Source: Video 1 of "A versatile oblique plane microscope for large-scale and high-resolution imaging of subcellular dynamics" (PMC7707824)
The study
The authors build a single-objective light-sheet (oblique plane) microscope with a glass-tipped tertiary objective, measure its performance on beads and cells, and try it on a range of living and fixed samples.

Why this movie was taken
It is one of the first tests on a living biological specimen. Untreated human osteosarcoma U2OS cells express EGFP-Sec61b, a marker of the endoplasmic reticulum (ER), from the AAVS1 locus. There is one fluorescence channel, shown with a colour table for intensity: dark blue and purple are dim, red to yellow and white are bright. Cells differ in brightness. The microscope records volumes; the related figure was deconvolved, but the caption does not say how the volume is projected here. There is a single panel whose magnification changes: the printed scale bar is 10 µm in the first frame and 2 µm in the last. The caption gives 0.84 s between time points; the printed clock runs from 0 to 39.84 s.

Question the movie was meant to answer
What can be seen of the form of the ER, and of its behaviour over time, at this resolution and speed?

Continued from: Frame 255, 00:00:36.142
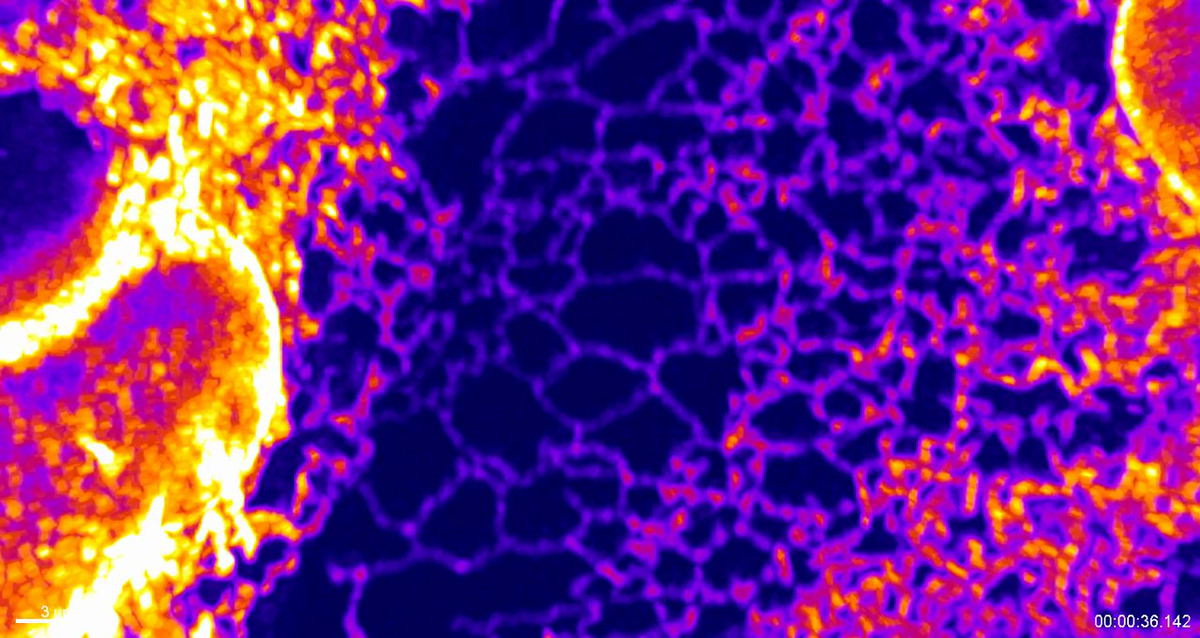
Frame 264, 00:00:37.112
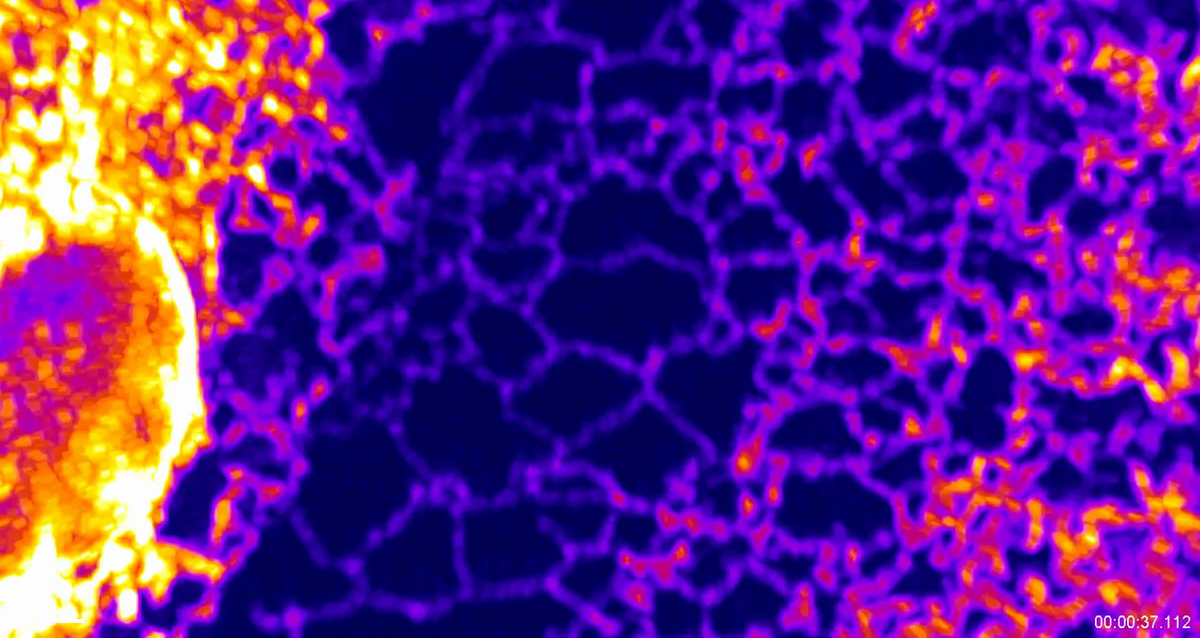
The ER reorganises small tubules in the crescent-nucleus cell within about one volume step, while in the neighbour's mesh two adjacent tubules begin to merge. By 36.8 s the branched prongs below the nucleus form a blunter mass, and the strand beside them straightens again and still reaches the thin web. Further up the flank, a triangular loop and an X-shaped crossing become distinct. Fusion or junction sliding could form such loops, but tubules tilting through depth could too, and one step hides the intermediate shapes.

In the neighbour, the doubled wall at the right of the widest polygon closes up along its middle, leaving a small rounded ring below, as membrane tension would favour. The tubule that meets this wall bows slightly more, from about 7 to 10% of its length, and develops a slight kink while staying attached. This is how a flexible membrane tube pinned at its ends should behave under thermal fluctuation or a local pull; the kink hints at a point load, perhaps a motor or organelle.

The nuclear envelope alongside keeps its smooth curve.

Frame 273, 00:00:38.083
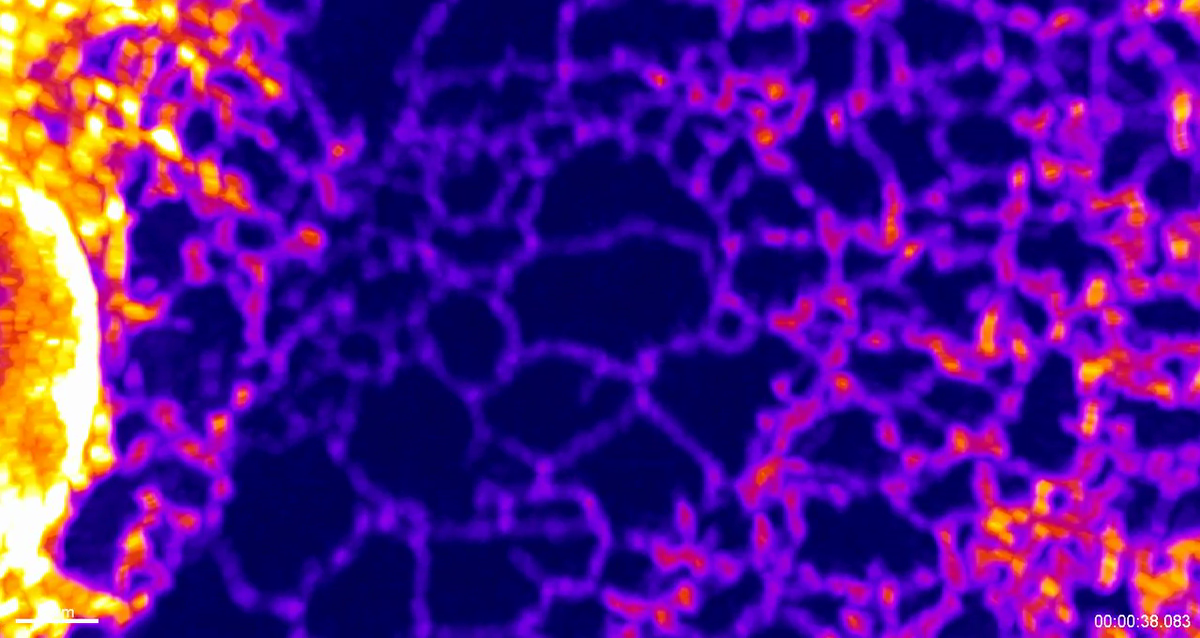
The ER reorganises part of the neighbour's sparse mesh in a single jump between 37.1 and 37.4 s. One volume is then shown until 38.1 s, so the apparent hold is not evidence of a pause. Left of the widest gaps, an angular polygon rounds up, as a shift in the tension along its tubules would allow. Inside the diamond-shaped polygon, a stub just under 1 µm long appears on the upper right edge, probably a new tubule starting to extend. Below the diamond, the oblique tubule closing its lower right neighbour dims to about half over a short stretch, so the adjoining gaps look merged. That stretch could have parted, thinned or left the imaged depth.

The bowed tubule keeps its end junctions and curve but loses its kink, so any point load there was brief. Beside the crescent nucleus, the ER-free gap becomes rounder and wider as strands around it shift, perhaps around an unlabelled organelle, while the envelope stays smooth. Most junctions hold here, but local connections can change within one volume step.

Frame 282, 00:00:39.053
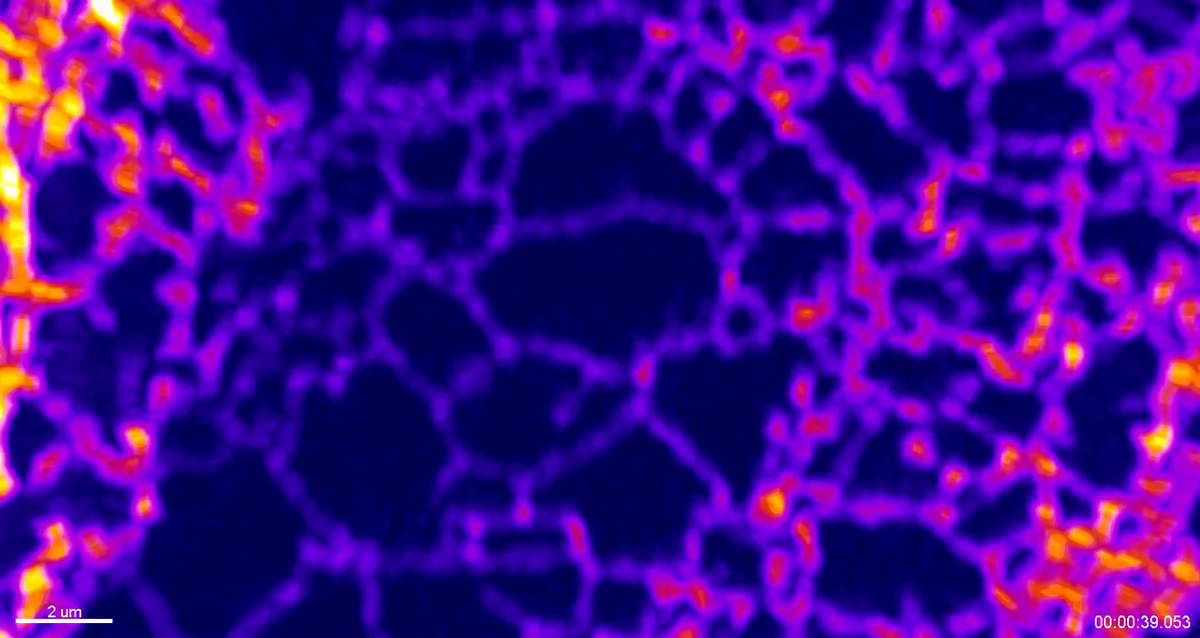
The ER sends a tubule across the diamond-shaped polygon and pulls it back, over what are two volume steps. The stub inside the diamond lengthens from just under 1 µm to over 2 µm and seems to span the polygon at 38.4–38.7 s, but it is a stub of about 1.2 µm again at 39.1 s. Extension and retraction at well over 1 µm/s, without stable, probably atlastin-driven, fusion, would explain this, though tilting through depth could mimic it. In COS7 cells, growing ER tubules likewise often retract without fusing (PMC11494354).

The surrounding mesh shows mainly reversible flexing. The polygon that had rounded up turns angular again by 38.4 s, as a passing fluctuation would allow. The bowed tubule flattens a little, from about 10 to 7% of its length, and its right end lines up with the tubule beyond. Below the diamond, the faded stretch of the lower right neighbour's edge regains some signal by 39.1 s, so it may have thinned or tilted rather than parted for good.

Meanwhile a micrometre-wide ring beside the widest gap persists. Beside the crescent nucleus, oblique strands shift but remain connected.

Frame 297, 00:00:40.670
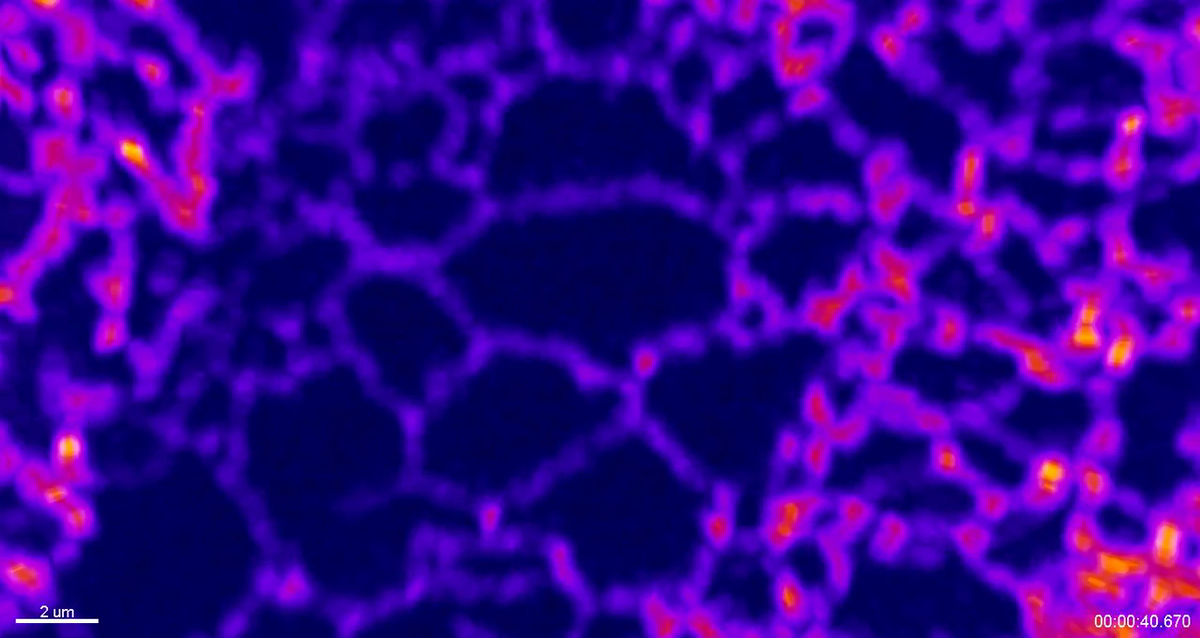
The ER abandons an unproductive connection inside the diamond-shaped polygon. Its free-looking stub shrinks to a spot by 40.0 s and is gone by 40.7 s, while the polygon's outer frame stays closed. This supports retraction without stable fusion, although the last remnant could have tilted out of the imaged depth.

Elsewhere in the sparse mesh, remodelling is again stepwise over about two volumes. The small ring beside the widest gap tightens, its opening narrowing from about 0.6 to 0.3 µm, as tension-driven ring closure would do. The tubule dividing two small gaps near the widest polygons becomes incomplete by 40.7 s. The top of the small four-sided polygon flattens into a thicker, brighter bridge, probably because neighbouring junctions slid together or tubules now overlap. The long arched tubule keeps both ends, so losses and reshaping remain local.

On the crescent-nucleus side, a strand that met a V-shaped piece at 40.0 s ends separately at 40.7 s. The thicker mesh toward the paired nuclei also rearranges, but its overlapping strands hide which connections changed.

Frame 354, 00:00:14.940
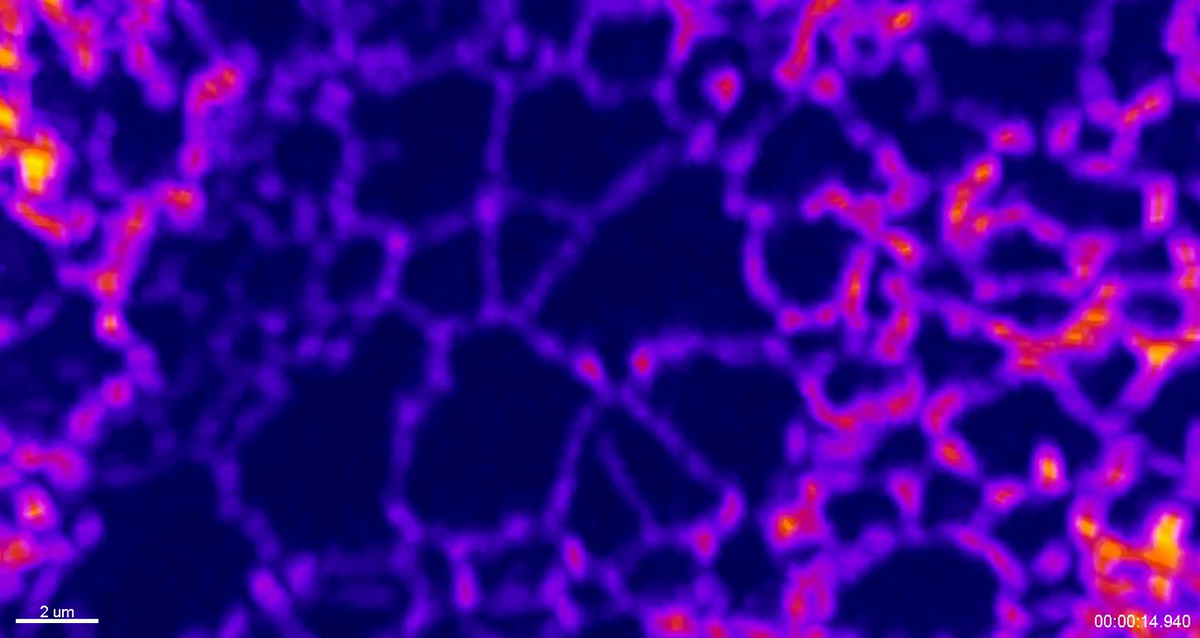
The ER in the neighbour's sparse mesh now makes new connections as well as losing one. The movie has restarted from near 0 s, so this stretch precedes the last note, and its differences from 40.7 s are not a new change.

Until about 11 s, a horizontal tubule bounds the top of the widest polygon. By 11.6 s it is pulled into a kink, by 12.5 s a branch of about 1.1 µm points down from it, and by 13.3 s that branch meets the opposite edge, dividing the polygon. It crosses the last 1.3 µm in one volume step, at least 1.6 µm/s, within the spread of COS7 tubule growth, 1.09 ± 0.75 µm/s (PMC11494354). A motor or microtubule tip probably pulls it, and atlastin fusion probably completes the link, as the branch stays joined to 14.9 s.

A second tubule rises between the V-shaped pair from 13.3 s and nears 2 µm by 14.9 s. Beside it, a small loop closed at about 1.7 s is open by 3.3 s. Its free arm stays about 1 µm long until 10 s, then shortens to a nub by 11.6 s, so release and retraction are separate steps. Gain and loss thus occur side by side.

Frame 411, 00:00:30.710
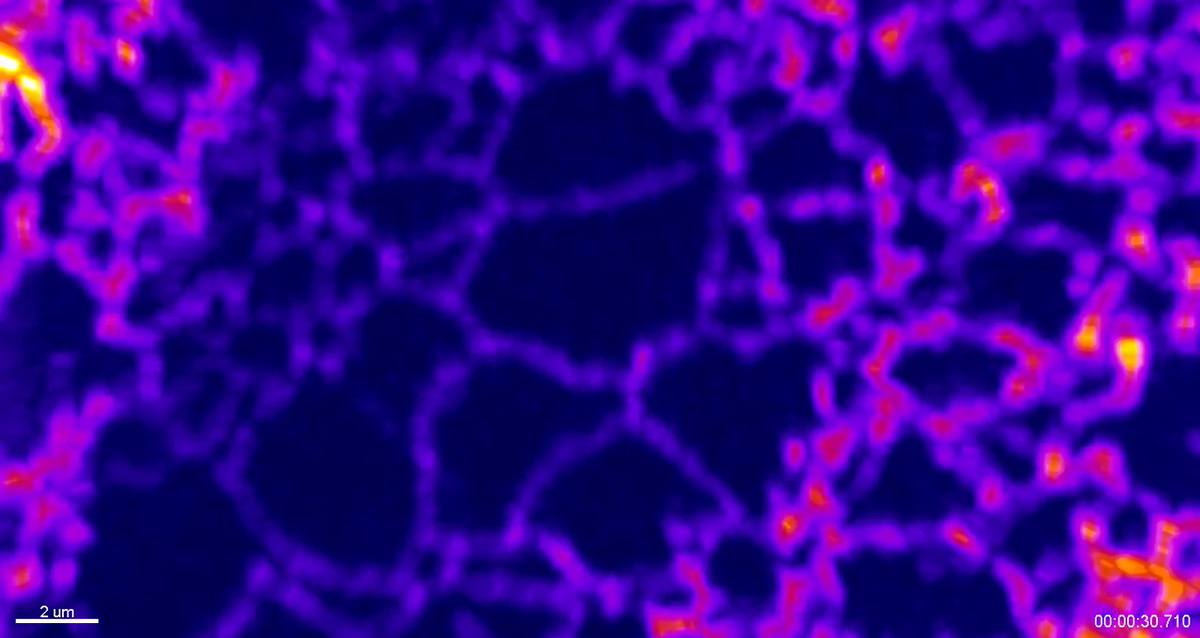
The ER simplifies this sparse mesh by sliding and retracting tubules, then adds a new one. The branch dividing the wide polygon is not withdrawn from its tip: its lower end slides up the neighbouring wall between 18.3 and 19.1 s, leaving a small ring that is gone by 19.9 s. Its parent tubule remains as a single strand. Zipping along the wall shortens total tubule length, as membrane tension favours.

The thin tubule between the V-shaped pair touches the left arm at 15.8 s, stands free again with a bright tip by 16.6 s, and is gone by 18.3 s, a contact that probably never fused. The V's left arm then bows outward, and from about 24 s the crowded crossing at its apex resolves into two three-way junctions joined by a short tubule, another length-saving change.

At 28.2 s a new tubule rises about 1.2 µm from the lower edge of the wide polygon; it is 2 µm long at 29.1 s and spans nearly 3 µm by 30.7 s, close to 1 µm/s. The parent strand's right end looks free from 29.9 s, unless it has tilted out of depth.

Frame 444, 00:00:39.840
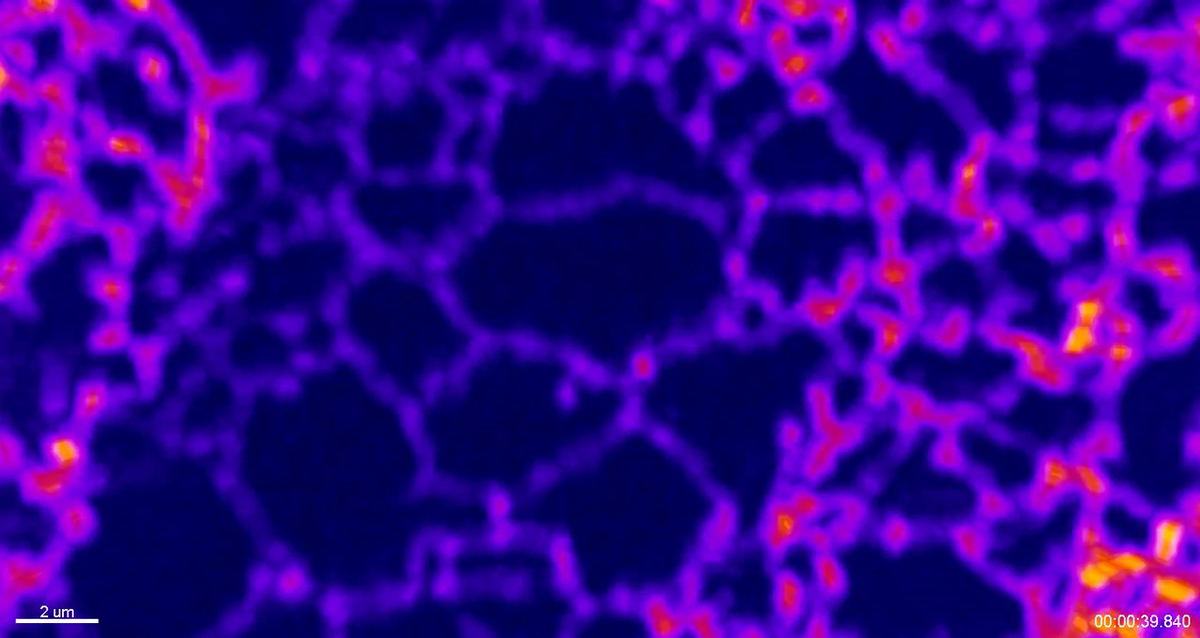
The ER closes this sparse mesh again where a tubule had looked loose, over the same last nine seconds already seen at lower magnification. The tubule crossing the widest opening, free-ended at 30.7 and 31.5 s, meets the newly grown upright tubule by 32.4 s and stays joined at 39.8 s. Probable atlastin fusion would make such a junction, although a thin end returning to the imaged depth could look similar.

The upright and the older wall beside it then zip together along their middle by 36.5 s, leaving a fork above and a small ring at their base. Membrane tension would favour such zippering, but closely apposed tubules might simply be unresolved.

Lower down, junctions exchange neighbours. The foot of the V's left arm slides toward the foot of the tubule beside it, the two meet by about 33 s, and by 35.7 s they hang from one short shared stem, which closes the diamond. Such T1 rearrangements, named after foams, are known in ER networks and save tubule length (PMC11494354). From one edge of the diamond, a short stub appears at 31.5–32.4 s and again from 37.4 s, fading to a spot by 39.8 s, so repeated extensions there fail to make a lasting link.

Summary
Each cell's ER joins its nuclear envelope, the crowded perinuclear membrane and a peripheral web of tubules. EGFP-Sec61β marks this membrane. From other work, curvature proteins shape the tubules, motors and microtubule tips pull them, and atlastin fuses them; none of these is labelled here.

Over about 40 s the web stayed connected at similar density while its links changed. In the binucleate or cleft cell's sparse margin, tubules grew: a branch crossed a wide polygon by 13.3 s and an upright tubule spanned the same polygon between 28.2 and 30.7 s, both at roughly 1 µm/s or more. Links were lost by sliding, as when the branch zipped up its wall by 19.9 s, or by release and retraction: a loop arm (3–12 s), a tubule in the long gap (free by 32.4 s, drawn back by 35.7 s) and stubs that never fused (13–18 and 37–40 s). Junctions exchanged neighbours at 31–36 s, probably under membrane tension, and a small ring tightened at the end. Nuclear envelopes and intranuclear folds barely moved, consistent with lamina support.

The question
The movie answers it partly. Form is clear in the thin periphery: the views at 34.5, 39.05 and 39.84 s show tubules, three-way junctions, polygons and a small ring, and the 0 and 28.4 s views place these within whole cells. Behaviour is clear at the scale of seconds: many polygons outlast several volumes, while some links form, slide, flex or disappear (2–20, 24–36 and 37–40.7 s). Tip speeds can be estimated only roughly, about 0.5–1.6 µm/s from two or three volumes each. Fusion itself and junction jitter are not resolved at 0.84 s, and tubules tilting through depth can mimic gain or loss. In the dense perinuclear ER, rearrangement is visible, but sheets, perforated sheets and tubular matrix cannot be told apart.

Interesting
1. Y- and wedge-shaped Sec61β marks keep their shapes inside several nuclei. They are probably envelope invaginations, which could bring ER calcium stores or export sites deep into the nucleus. Confidence is fairly high for folds, low for function. Lamin and nuclear-pore co-labelling, electron microscopy and nuclear calcium imaging would test this.

2. A roughly 10 µm ER-free compartment sits in the crescent nucleus's concavity, edged by scalloped ER. It may be a vacuole that indents the nucleus and forms ER contacts. Confidence is moderate for a vacuole, low for contacts. LAMP1, dextran uptake, a lipid dye and a DNA stain would identify it; shrinking it should show whether the nucleus rounds up.

3. Some tubules reach or nearly reach a neighbour and still fail: one between the V-shaped pair touched at 15.8 s and was gone by 18.3 s, and stubs rose twice from the same edge of the diamond without a lasting link. In COS7 cells, growing ER tubules that fuse and those that retract advance at similar speeds (PMC11494354), so what happens after contact, perhaps local atlastin or tension, may decide. Confidence is moderate for the failures, low for the cause. Faster volumes with labelled microtubules and atlastin, plus atlastin depletion, would test it.

